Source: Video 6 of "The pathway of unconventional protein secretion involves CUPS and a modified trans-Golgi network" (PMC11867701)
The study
The authors starve budding yeast in 2% potassium acetate, which triggers secretion of proteins lacking a signal sequence, and use live imaging to follow CUPS, a compartment marked by the protein Grh1, together with late Golgi and SNARE proteins.

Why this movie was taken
It is part of the description of Grh1-positive membranes early in starvation. The caption says the same cells as Video 1, but the two colours suggest Video 5 is meant: cells expressing Grh1-2xmCherry (probably magenta, marks CUPS) and GFP-Snc2 (probably green, a v-SNARE), after 1 h of starvation. This strain, timing and colour key are inferred. Single panel: a 3D rendering of deconvolved super-resolution confocal (SCLIM) stacks, with sections 100 nm apart. One stack every 10 s, played at 20× speed; about 16 distinct images in the file, no printed clock. One grid unit is 0.354 µm; X and Y axes are drawn.

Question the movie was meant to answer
How do Grh1-positive structures behave over time early in starvation, in shape, number, position and contact with each other?

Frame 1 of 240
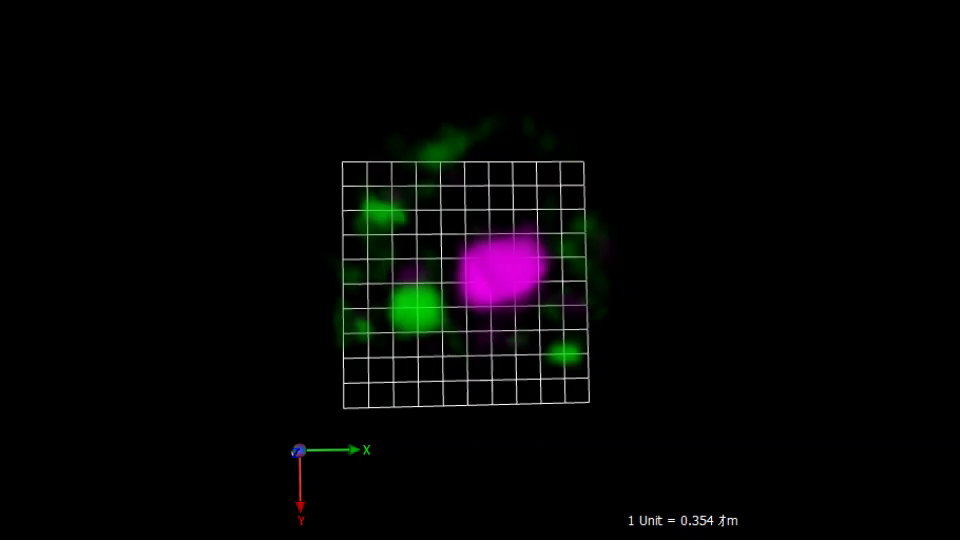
This starved yeast cell holds almost all of its visible Grh1 in one large body, most likely CUPS or a cluster of the membranes that build it, while its Snc2 membranes remain dispersed. I am assuming the inferred labels are right: Grh1-2xmCherry and GFP-Snc2, after about 1 h in potassium acetate.

Grh1 is the yeast GRASP protein. In other work it sits on early Golgi membranes and ER exit sites during growth, and moves to CUPS on starvation (PMC4868542), when cells release proteins without a signal sequence, such as Acb1 and SOD1. Snc2 is a v-SNARE that drives fusion of secretory vesicles with the plasma membrane and is then recycled by endocytosis through endosomes and the late Golgi.

Here the Grh1 body spans roughly 1.2 by 1 µm. Electron tomography puts single CUPS nearer 0.2 µm, as networks of tubules and vesicles that are still uneven in size at 45 min of starvation (PMC4868542). The body is therefore probably a cluster of such elements, enlarged by optical blur and by any movement during the stack. Fainter Grh1 patches lie nearby, one abutting a 0.7 µm Snc2 compartment that is probably late Golgi or endosome. Smaller Snc2 structures and weak signal toward the periphery probably include the plasma membrane. The main Grh1 body does not visibly merge with Snc2 membranes. The series can now test whether it holds together, changes shape, divides or makes contacts.

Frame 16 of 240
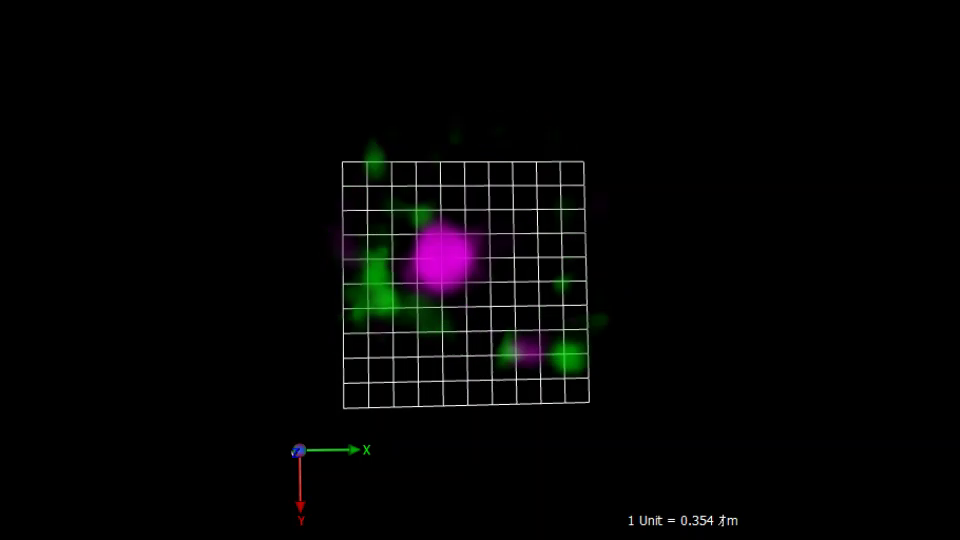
The main Grh1 compartment is mobile and deformable: over one stack interval, about 10 s, it appears to have shifted roughly 0.9 µm and rounded up to about 0.9 by 1 µm. An Snc2 spot at the opposite side of the cell barely moved, so drift of the whole cell is unlikely. The Grh1 compartment probably moved through the cytoplasm by diffusion or cytoskeletal forces. Its total Grh1 signal also falls by about a third, so it did not simply compact, which would pack the same Grh1 more tightly. Loss of membrane, rotation that hides overlapping parts, a change in imaged depth or bleaching could each contribute; Snc2 over the whole cell falls about as much.

A separate Grh1 patch of about 0.4 µm is now clear between two Snc2 structures, overlapping one at its edge. It may have budded from the main body, but no connection was caught, and a faint patch already lay near there before.

The Snc2 membranes changed more: the compact 0.7 µm compartment is gone, and an irregular cluster lies nearby, suggesting rapid remodelling or exchange. Another Snc2 spot now borders the main Grh1 body, a possible contact, though projection through depth could bring separate membranes together.

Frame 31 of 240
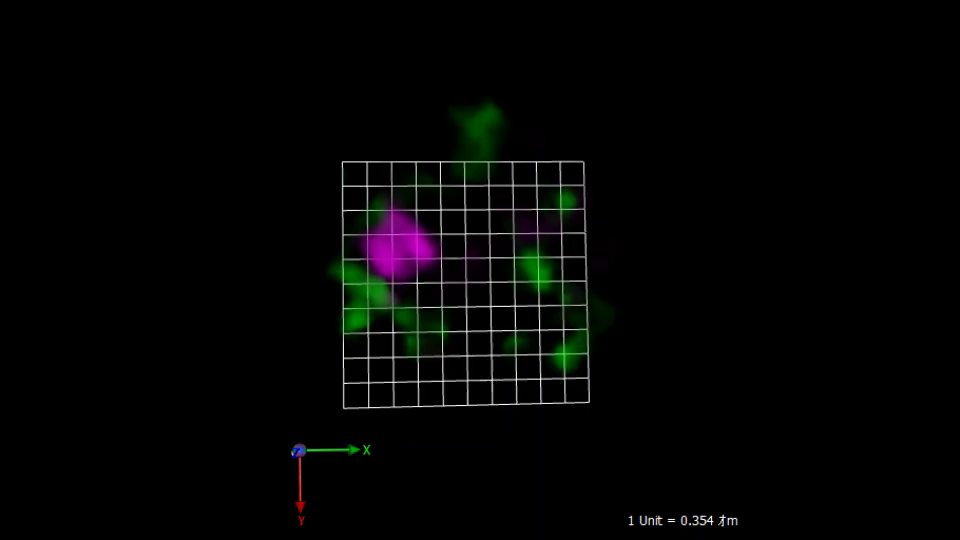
The Grh1 compartment stays in one piece while it rearranges and keeps losing signal. Within about 10 s it shifts another 0.6 to 0.7 µm and opens from a smooth, round body into an angular one about 1.1 µm across, with two brighter lobes joined by dimmer signal. The rounding was therefore transient. The body now carries roughly half or less of the Grh1 signal it started with, while total Snc2 recovers slightly, so a common dimming of both markers does not explain the loss. Grh1 membrane may be leaving the body as pieces too faint to see, or Grh1 may be bleaching. The lobes could be folds of one cup-like or tubular membrane, or closely packed elements; rotation could also expose them. They remain joined, so this is not division.

The small Grh1 patch is no longer visible, although the Snc2 spot beside it persists. It may have dispersed, moved or lost Grh1, so it gives little support for lasting budding.

Snc2 membranes keep turning over, with new structures appearing elsewhere and the nearby cluster splitting into several pieces. One of these now borders the Grh1 body, with little overlap. That suggests close apposition of distinct compartments rather than mixing, but does not show tethering or fusion.

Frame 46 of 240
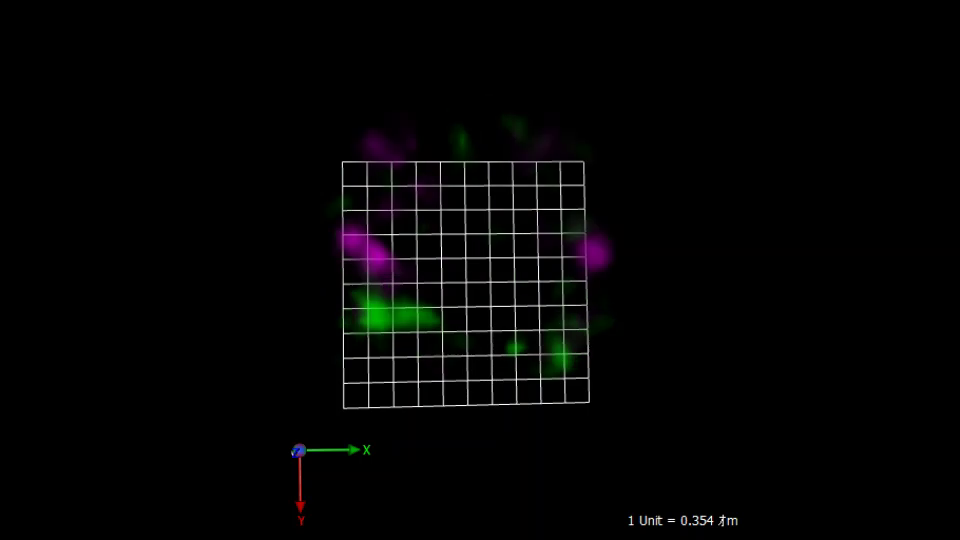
The Grh1 compartment no longer holds together as one large body: within about 10 s, Grh1 is spread over several structures. Near the old site, a narrow two-lobed element remains, about 1.1 µm long but only 0.4 µm wide. A separate 0.5 µm Grh1 body now sits some 3 µm away across the cell, with fainter patches elsewhere. The large body may have been a loose cluster of smaller elements that partly dispersed, or a folded membrane that fragmented or turned edge-on. The distant body could be a piece that travelled, but no transit was caught; it may instead have entered the imaged volume or gained Grh1 locally. The element at the old site holds only about 40% of the body's previous signal, and the clear pieces together about 60%, so some Grh1 has also dispersed below detection, bleached or left the imaged depth.

Snc2 membranes near the main Grh1 element do the opposite, gathering from scattered pieces into a bar about 1.2 µm long, perhaps by clustering or fusion. The earlier close apposition has opened into a narrow gap containing only faint Grh1, so any contact was brief.

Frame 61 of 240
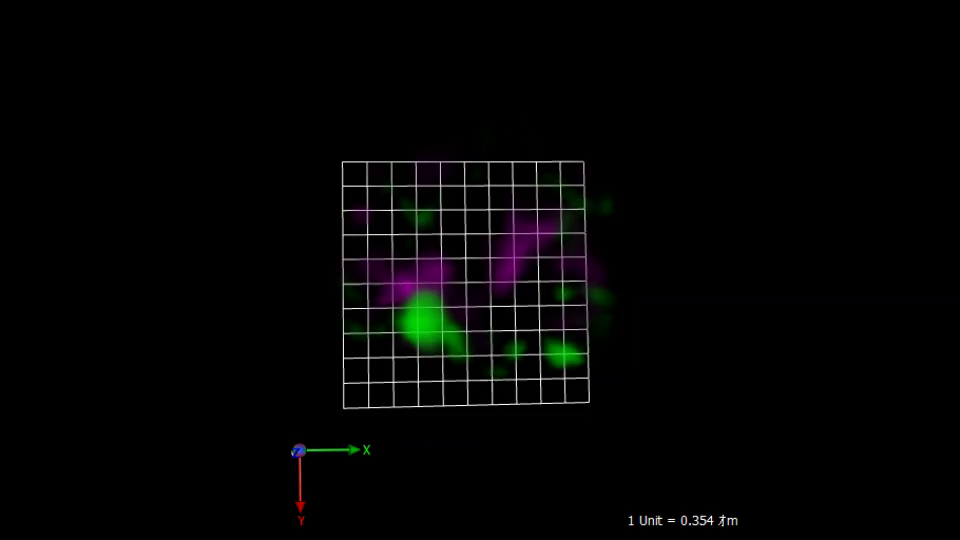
The starved cell still has its Grh1 in separate pieces, and these have become more extended and less bright at their peaks. Near the original site, the compact two-lobed element gives way to an irregular patch about 1.1 µm across, shifted roughly 0.8 µm. Across the cell, the round 0.5 µm body is replaced by faint signal, while an elongated Grh1 structure about 1.4 µm long appears roughly 1 µm from it. The round body may have moved and stretched into a tubule or turned a sheet edge-on, but separate small elements lining up would look similar. Total visible Grh1 does not fall but rises by about a fifth, which fits Grh1 spreading over more membrane and coming into view better than bleaching.

The Snc2 bar has condensed into a bright body about 0.7 by 0.8 µm with a short tail, probably by clustering or fusion of late Golgi or endosomal membranes. It now abuts the Grh1 patch with little overlap. The apposition I called brief has therefore recurred, possibly as repeated contact or simply chance encounters in a crowded cell.

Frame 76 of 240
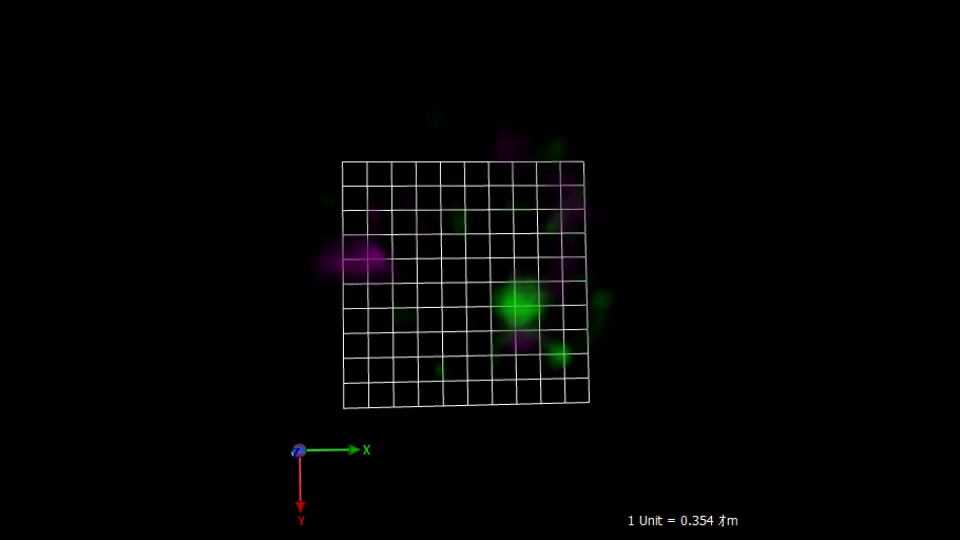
The Grh1 and Snc2 membranes that abutted have parted within about 10 s, so that apposition was not a stable attachment. The nearest match to the Grh1 patch lies about 0.9 µm away, toward one side of the cell, as a body about 1 by 0.5 µm. The large Snc2 body now lies about 1.4 µm in the opposite direction, rounded and without its tail. Opposite shifts, with a smaller Snc2 spot nearly in place, argue against whole-cell drift. The Snc2 body at the new site carries only about half the signal of the earlier one, so if that compartment moved it did not arrive intact; it may instead have dispersed as another formed.

The elongated Grh1 structure is gone, leaving only faint patches toward that side of the cell, so it was not a lasting tubule in view. It may have broken up or left the imaged depth. Total visible Grh1 falls by more than half and Snc2 by about half in this one interval, so a change in depth or signal probably contributes. A small, dim Grh1 patch, about 0.4 µm, now touches the Snc2 body. Its origin is unseen, but Snc2 membranes again border Grh1 elements with little mixing, either through short-lived contacts or by chance.

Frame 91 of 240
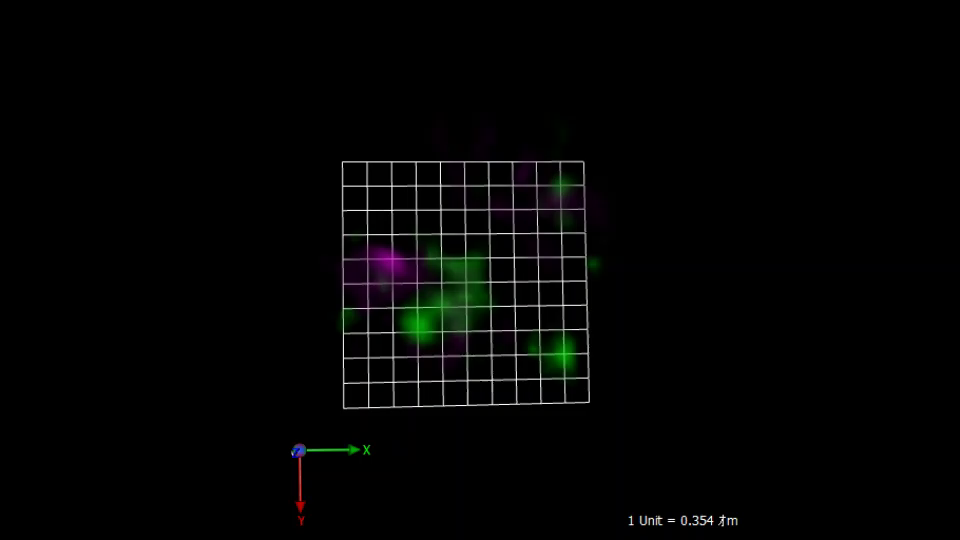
The Snc2 membranes remodel most over this interval: the rounded body gives way, within about 10 s, to a 0.5 µm bright spot joined to a dimmer, branched array about 1.3 µm across, nearer the main Grh1 compartment. The bright spot lies within about 0.1 µm of where the tailed Snc2 body sat 20 s earlier. Snc2 membranes may therefore have moved away and returned, or that place may repeatedly gather them. The array could be tubules or a vesicle cluster, as late Golgi or endosomes can form, opened from the rounded body or gathered from other membranes. A smaller Snc2 spot stays in place and brightens, so the cell itself has not shifted.

The Grh1 compartment is steadier: its brightest part shifts only 0.2 to 0.4 µm, total visible Grh1 is unchanged, and dimmer Grh1 around it now spans roughly 1.1 by 0.9 µm. It may be one broad membrane or regathered pieces, so the earlier fragmentation may not be lasting.

Its edge again borders Snc2 membranes. A weak Snc2 spot overlaps the dim Grh1 region, a possible small contact, though superposition through depth could explain it. The Grh1 patch that touched the Snc2 body is gone; only faint Grh1 lies beside the new array.

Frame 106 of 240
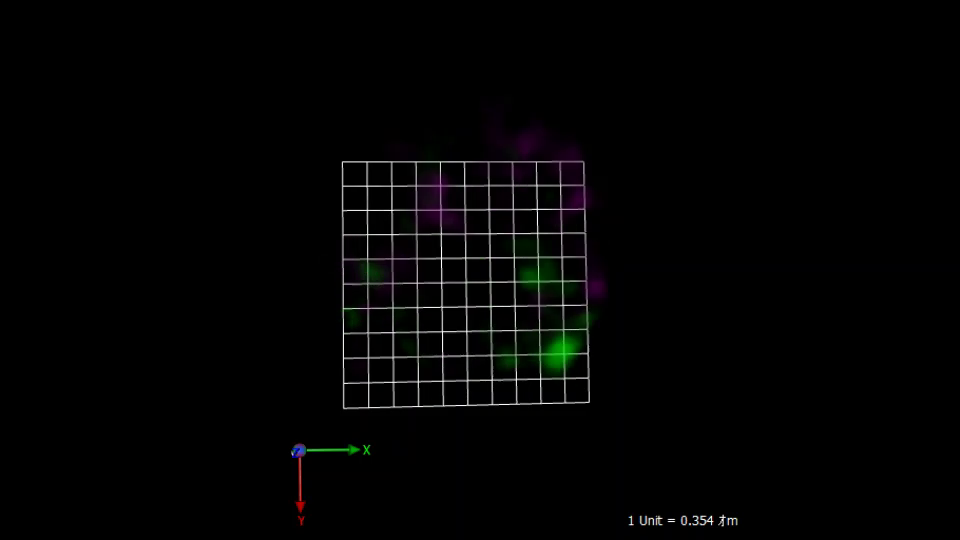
The Grh1 compartment has lost its bright core within about 10 s, leaving Grh1 in several dim, separate patches. Only a trace remains at its former site. The largest patch, an irregular structure about 0.8 by 0.6 µm, lies roughly 1.1 µm away, and smaller ones lie toward the opposite side of the cell. The brightest Grh1 drops to less than half, yet total visible Grh1 falls by only about 15%. That favours a compartment that broke up and spread through the cell over one that left the imaged depth or bleached, although an exchange of membranes through depth could by chance leave the total similar. The regathering I suggested last time was therefore brief at best.

The branched Snc2 array and its bright spot have also gone, while a smaller, dimmer Snc2 cluster appears about 1 µm away, perhaps a relocated remnant. The persistent Snc2 spot stays in place and remains bright, arguing against lateral drift or general signal loss. A weak Snc2 spot lies beside the residual Grh1, but the main Grh1 patch now has no clear Snc2 neighbour, so extensive apposition has not persisted.

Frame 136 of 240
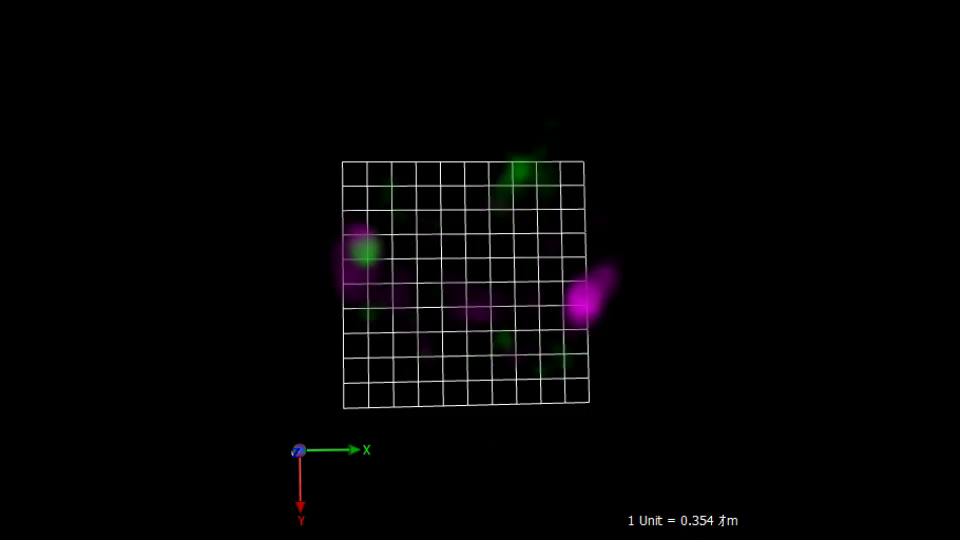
Bright Grh1 compartments reappear in the starved cell within about 20 s, and visible Grh1 at least doubles. Gathering of the scattered patches may be part of this, but the visible patches alone held too little signal to account for it. Grh1 first appeared in two compact spots on opposite sides of the cell, beside a broad, dim array. Then the array vanished, while one spot gave way to a bright body about 0.5 by 0.65 µm with a short tail, roughly 0.7 µm away. Array membranes may have collapsed or clustered into it, Grh1 too diffuse to see may have been recruited, or a compartment may have entered the imaged depth. New synthesis is unlikely to be this fast, and bleaching cannot explain a rise.

On the opposite side, a dimmer Grh1 structure about 1.1 µm long now partly overlaps a 0.45 µm Snc2 spot, a possible contact unless they are separated in depth.

The long-persistent Snc2 spot briefly abutted the Grh1 spot that preceded the bright body, then dimmed nearly to nothing. Its membranes may have dispersed or left the volume; transfer to Grh1 membranes is not shown. An elongated Snc2 structure appears elsewhere, its origin unseen.

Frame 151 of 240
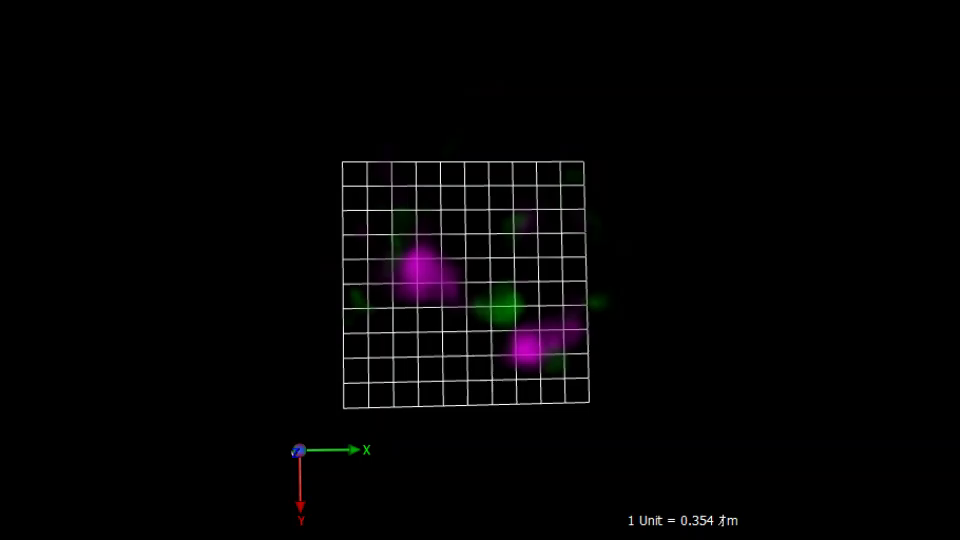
The starved cell now holds two substantial Grh1 compartments instead of one bright body and dim remnants, so its Grh1 is concentrated but not in a single CUPS. Total visible Grh1 rises a little further, so dim or out-of-view membranes have probably been added as well as rearranged. About 1 µm from the former dim, elongated structure, a bright lobed body roughly 0.95 by 0.9 µm has appeared. That structure may have moved and compacted, perhaps taking in the faint Grh1 patch that lay between the two bodies and is now gone, or a compartment may have entered the imaged depth.

The other body keeps its compact core and side tail while lying about 1.1 µm from its previous position, probably one compartment that travelled as its tail lengthened. The two appear displaced toward each other, which whole-cell drift cannot explain.

The Snc2 spot that overlapped Grh1 is gone, so that overlap did not last. A new Snc2 body, about 0.75 µm long, sits between the compartments, nearly abutting the tailed one but separate from the other. Its origin is unseen, and proximity does not show tethering or transfer. Faint Snc2 remains beside the tail, at the site of the long-persistent spot.

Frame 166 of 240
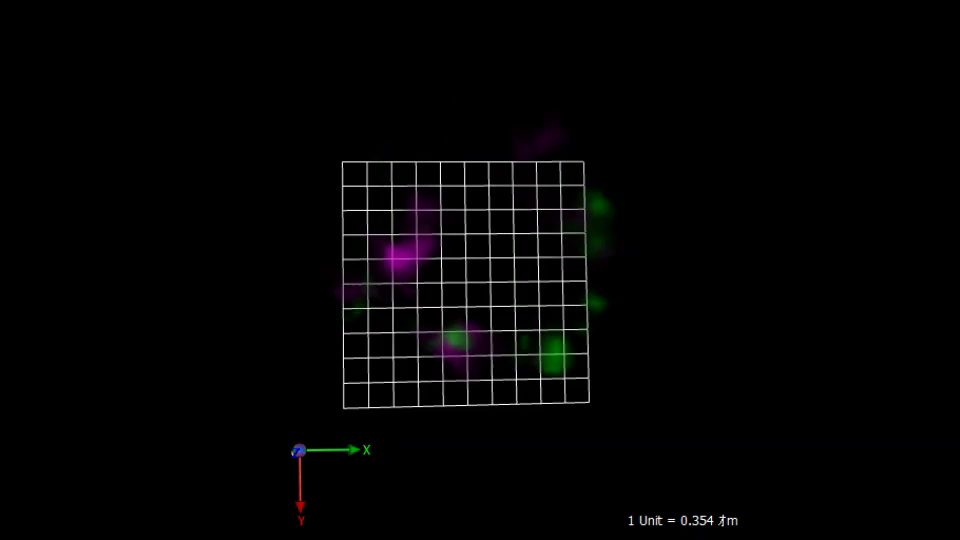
The cell's two substantial Grh1 compartments do not last: within about 10 s, one has remodelled, the other has lost its compact core, and total visible Grh1 falls by about two-fifths or more. The first shifts only about 0.4 µm, so it is probably the same compartment, now dimmer and drawn from a lobed mass into a bent body with a faint extension, about 1.2 µm long overall. It may have unfolded into a tubule, shed membrane or turned within the volume.

The tailed body is gone, and a dim, diffuse Grh1 patch lies about 1 µm from its former core, perhaps a dispersed remnant. It is far too faint to hold all that the body lost, so Grh1 also spread below detection or left the imaged depth. A 0.4 µm Snc2 spot sits largely within this patch, a closer overlap than most earlier appositions. That could be contact or some mixing, but superposition through depth is not excluded.

The Snc2 body between the compartments has disappeared. Meanwhile a bright Snc2 body is back within about 0.15 µm of where the long-persistent spot sat before it dimmed. Its return points to a fixed site that refilled or came back into depth, although the lost body moving about 1 µm there is possible. Another peripheral Snc2 spot stays put, arguing against whole-cell drift.

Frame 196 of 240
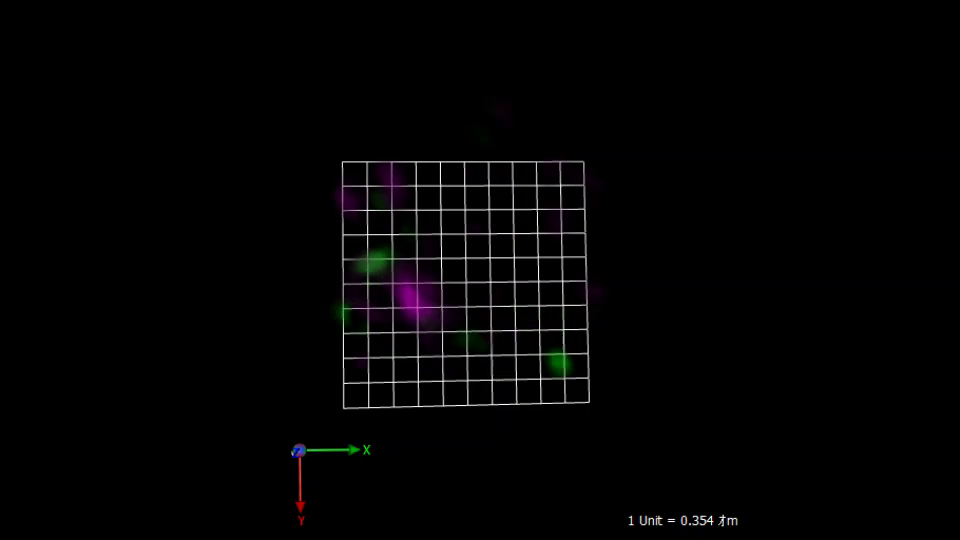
The starved cell briefly concentrates its Grh1 into a bright, round body about 0.7 µm across, then loses it within about 10 s, so even a well-formed compartment was not stable in view. That body appeared about 1.5 µm from the earlier bent one, which vanished. The bent body may have moved and rounded up, or it dispersed as another formed or entered the imaged depth. No matching fragments mark the round body's site.

Meanwhile the diffuse Grh1 patch probably regathered rather than dispersing for good. It became a brighter, tailed body about 0.5 µm away, then the present elongated one, about 0.8 µm long and shifted a further 0.55 µm.

The Snc2 overlap with that patch did not persist: Snc2 lay only at the tailed body's edge. Another Snc2 body brightened nearby and now almost touches the elongated Grh1 body's end, again favouring apposition over mixing. Across the cell, an Snc2 body stays within about 0.1 µm but shrinks, arguing against whole-cell drift.

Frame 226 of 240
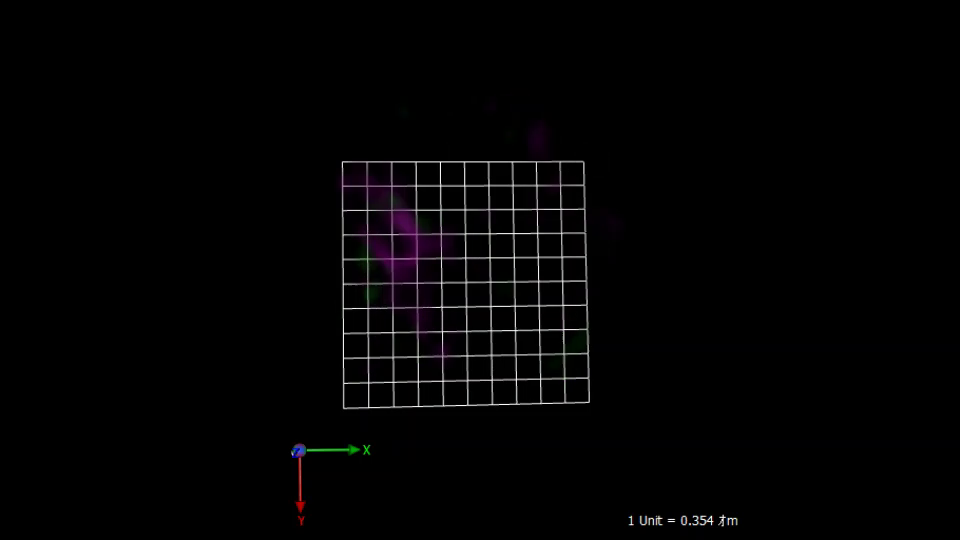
The cell's compact Grh1 bodies are again short-lived in view, replaced by a dim, branched array. First the elongated body grows brighter and lengthens to about 1.1 µm, while two faint patches elsewhere give way to a bright spot about 0.4 µm across. Within about 10 s both compact bodies are gone. Between their sites, Grh1 forms arms around a darker gap, about 1.3 by 1.1 µm, with a faint trail beyond. One or both bodies may have unfolded into tubules or a fenestrated, cup-like sheet; small elements lining up in projection would look similar.

Snc2 briefly overlaps one half of the elongated Grh1 body, so apposition without mixing is not the rule, although separation in depth remains possible. Afterwards only weak Snc2 spots border the array or overlap one arm. The Snc2 body across the cell held its place, then nearly vanished too. Almost all Snc2 fades in the same 10 s, while visible Grh1 falls by about 40%. A loss this general probably includes a shift in imaged depth or signal, but the new Grh1 shape requires rearrangement or different membranes coming into view.

